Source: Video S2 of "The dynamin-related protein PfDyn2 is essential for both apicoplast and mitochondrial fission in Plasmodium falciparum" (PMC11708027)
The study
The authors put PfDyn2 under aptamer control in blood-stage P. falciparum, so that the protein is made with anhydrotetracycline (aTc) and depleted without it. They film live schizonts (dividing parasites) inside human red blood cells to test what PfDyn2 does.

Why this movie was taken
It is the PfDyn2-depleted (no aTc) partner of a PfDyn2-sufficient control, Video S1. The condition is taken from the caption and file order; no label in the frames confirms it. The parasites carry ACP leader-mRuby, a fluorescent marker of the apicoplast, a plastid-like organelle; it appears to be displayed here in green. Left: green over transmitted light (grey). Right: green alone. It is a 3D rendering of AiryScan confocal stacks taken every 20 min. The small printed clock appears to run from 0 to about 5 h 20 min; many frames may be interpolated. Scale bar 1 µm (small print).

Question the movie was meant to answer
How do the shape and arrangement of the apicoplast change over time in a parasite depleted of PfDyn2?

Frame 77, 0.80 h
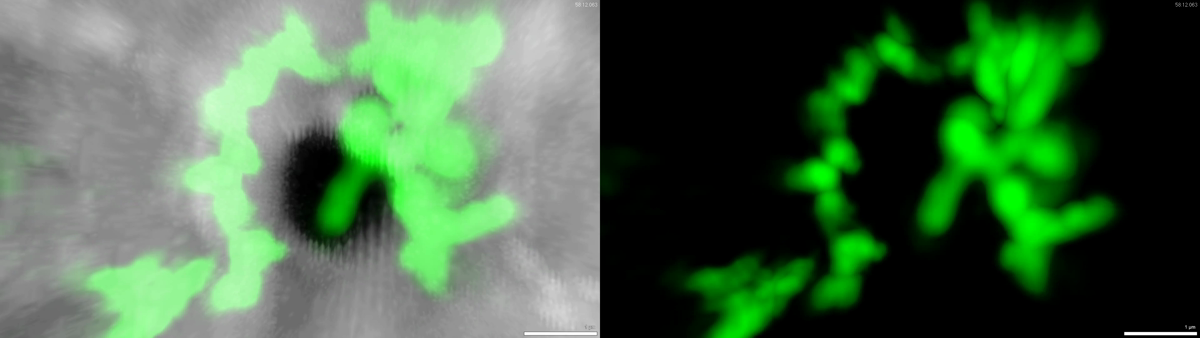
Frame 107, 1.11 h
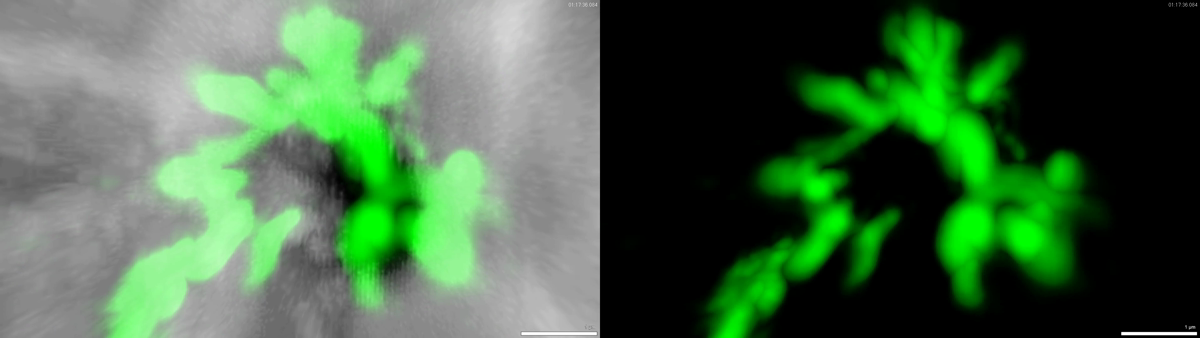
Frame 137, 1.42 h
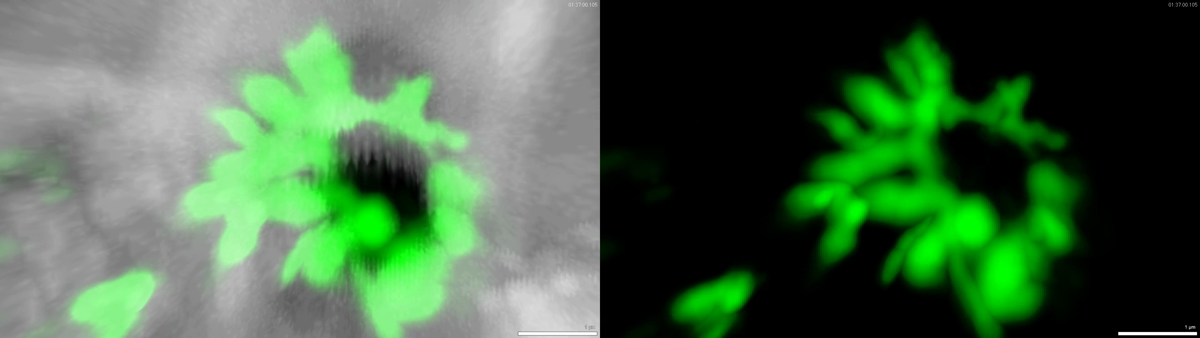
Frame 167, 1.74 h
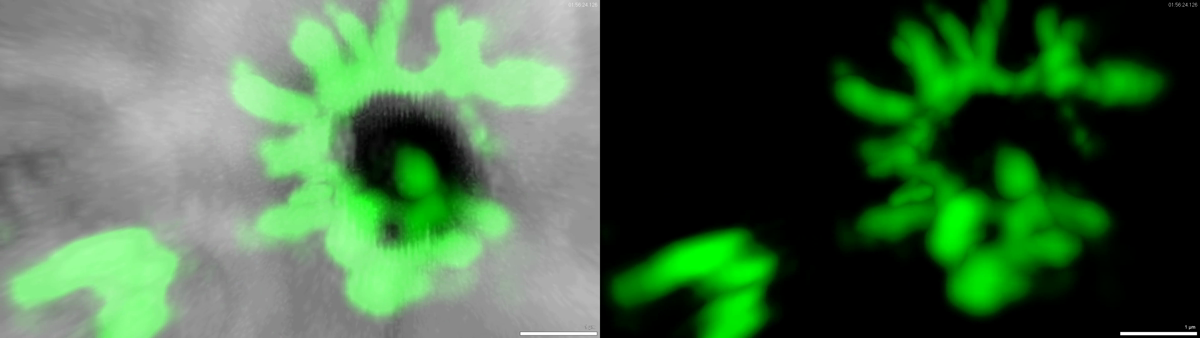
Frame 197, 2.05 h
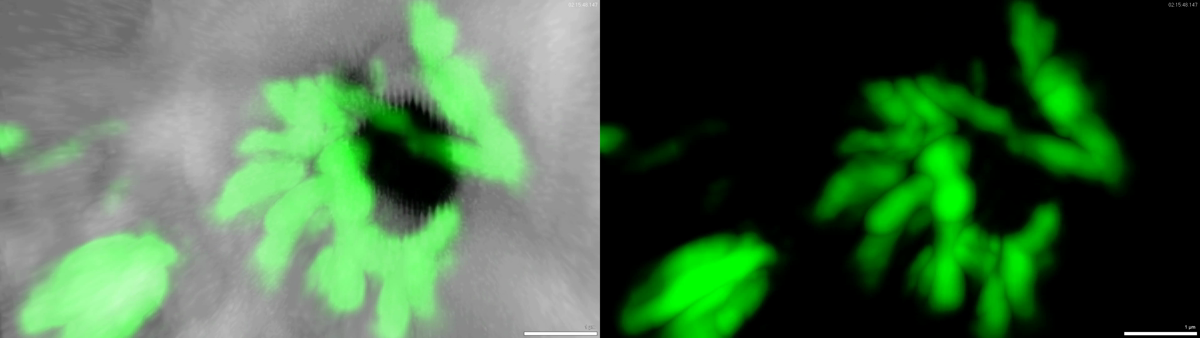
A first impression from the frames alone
The crown-like layout forms within about two imaging steps despite reported PfDyn2 depletion. Seen: at clock about 58 min the organelle is a beaded arch with a lobed flank. By about 1 h 37 min nearly all visible branches radiate around the pigment, and by 1 h 56 min they form a wheel with joined inner ends. Known: a branched crown touching centriolar plaques precedes normal fission, and it also forms without PfAnchor. Inference: branch positioning is separable from cutting, and something other than PfDyn2, perhaps capture by centriolar plaques, pulls branches outward quickly. The abruptness suggests a switch rather than gradual growth. Confounds are parasite rotation, a single cell and unlabelled nuclei.

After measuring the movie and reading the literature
Plastid still forms its crown without PfDyn2
In one malaria parasite reported to lack the cutting protein PfDyn2, the plastid still rearranges from a beaded arch into a crown of branches around the pigment; the change looks progressive more than sudden, and the crown layout is already known from normal and other division-blocked parasites.

Before a malaria schizont buds, its single plastid (apicoplast) branches so that each daughter can receive a piece. Does that layout still form when the cutting protein PfDyn2 is reported to be depleted, and does it form as a switch?

What could not be tested comes first. There is one depleted apicoplast movie and one cell, with no raw volume to re-render, no marker of centriolar plaques, nuclei or membrane complex, and no PfDyn2 readout for this cell.

In that cell (1 of 1) the layout forms. Stacks are 19.4 min apart and frames between are small camera moves. Between 58 min and 1 h 37 min, two intervals, a beaded arch with a lobed flank becomes a rosette around the pigment, and by 1 h 56 min a wheel. At moderate thresholds it is projected as one piece; at the highest it breaks up.

A switch is not supported. Lobes are on the flank at 19 and 39 min and stout fingers at 58 min. A radial score, -1 for a ring and +1 for free spokes, runs -0.50, -0.19, -0.08, -0.03, 0.17 and then levels off; its largest rise is the first, before the claimed window. A ramp to a plateau fits better than any step. Evidence the other way: the second-largest radial rise and the largest rise in outer tips fall at 58-78 min, the score dips at 116 min, and crown values overlap random rods. A quicker phase is possible; view changes also exaggerate jumps.

The one sufficient control also ends radial, but is already in about ten projected pieces before its rods align. Unsynchronised clocks, one cell each and an early oblique view scoring 0.24 make this a lead only.

That positioning is separable from cutting is plausible but essentially in print. The source states that depleted parasites still branch, prints this movie through the rosette, and finds normal plaque ratios, 49 of 49. In the U-ExM atlas, 11 of 11 segmenting schizonts had a branch on every plaque, against few or no contacts in 5 of 5 earlier ones. The PfAnchor study reports the crown and its plaque association without that PfDyn2 partner. What remains new is a live example in one cell reported as PfDyn2-depleted; the source neither names nor times the crown.

Capture and pulling by plaques are inferred and untested; growth, or moulding by budding daughters, could give the same picture.

Verdict: a real shape sequence, abruptness overstated, mechanism untested. The useful test is a plaque marker with the apicoplast, filmed every few minutes, with and without aTc, in many schizonts.

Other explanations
1. Viewpoint: parasite or camera turning adds to the apparent speed (about 50% to contribute, under 10% to explain all). For: pigment, neighbour and zoom shift between stacks; scale bar 58 to 78 px. Against: finger number and shape change, and radial fingers persist in later stacks. Re-rendering, the decisive test, cannot be run.
2. Branch growth without plaque capture (about 25%). For: lobes from 19 min, ramp fits best. Against: all branches touch plaques in normal segmenting cells. Not excluded.
3. Passive moulding between nuclei or budding daughters (about 20%). For: fingers lie between a central pigment and the periphery. Against: nothing specific; no nuclear or membrane marker. Not excluded.
4. Residual PfDyn2 shaping the organelle (about 10%). Loss is shown by blot for the population, not for this cell.
These overlap and need not sum to 1.

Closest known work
Nearest: PMC12083691 (PfAnchor preprint; opened). One branched crown-shaped apicoplast connecting all outer plaques also forms without PfAnchor, which binds PfDyn2. Same: layout survives when cutting is blocked, said explicitly. Differs: PfAnchor not PfDyn2. Its Fig S6 was not viewed.
PMC10727503 (U-ExM atlas; opened): contacts go from few or none to all branches once segmentation starts, fixed normal cells.
PMC11708027 (source; opened): same movie, branching persists in depleted cells.
PMC10653800 (Toxoplasma MyoF/actin; passages): elongation precedes and does not need centrosome association; TgDrpA acts later.
PMC11695595 (volume EM; passages): early networks, later divided apicoplasts; no crown test.
PMC7302870, PMC9100674: search hits, not opened.
LEFT AS NEW: only a live, 20-min-resolved example of the crown forming in one cell reported to be PfDyn2-depleted.

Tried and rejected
Structure-tensor radial score: failed its spoke control (0.10 where 1 was due) and is not used; its S1 rise also vanished when centred on the largest fragment. Replaced by a skeleton-segment score that separates ring from free spokes, though a crown (0.20) is not separable from random rods by it.
Onset comparison between S1 and S2: rejected, arbitrary clock starts.
Staging with the CINCH movies: no apicoplast channel. S4: mitochondria only.
Finger-thickness comparison: dropped, zoom and display scaling differ (bar about 35 px in S1, 75 px in S2).
Step against ramp fit: run on request; favours ramp to plateau, with the counter-evidence listed above.

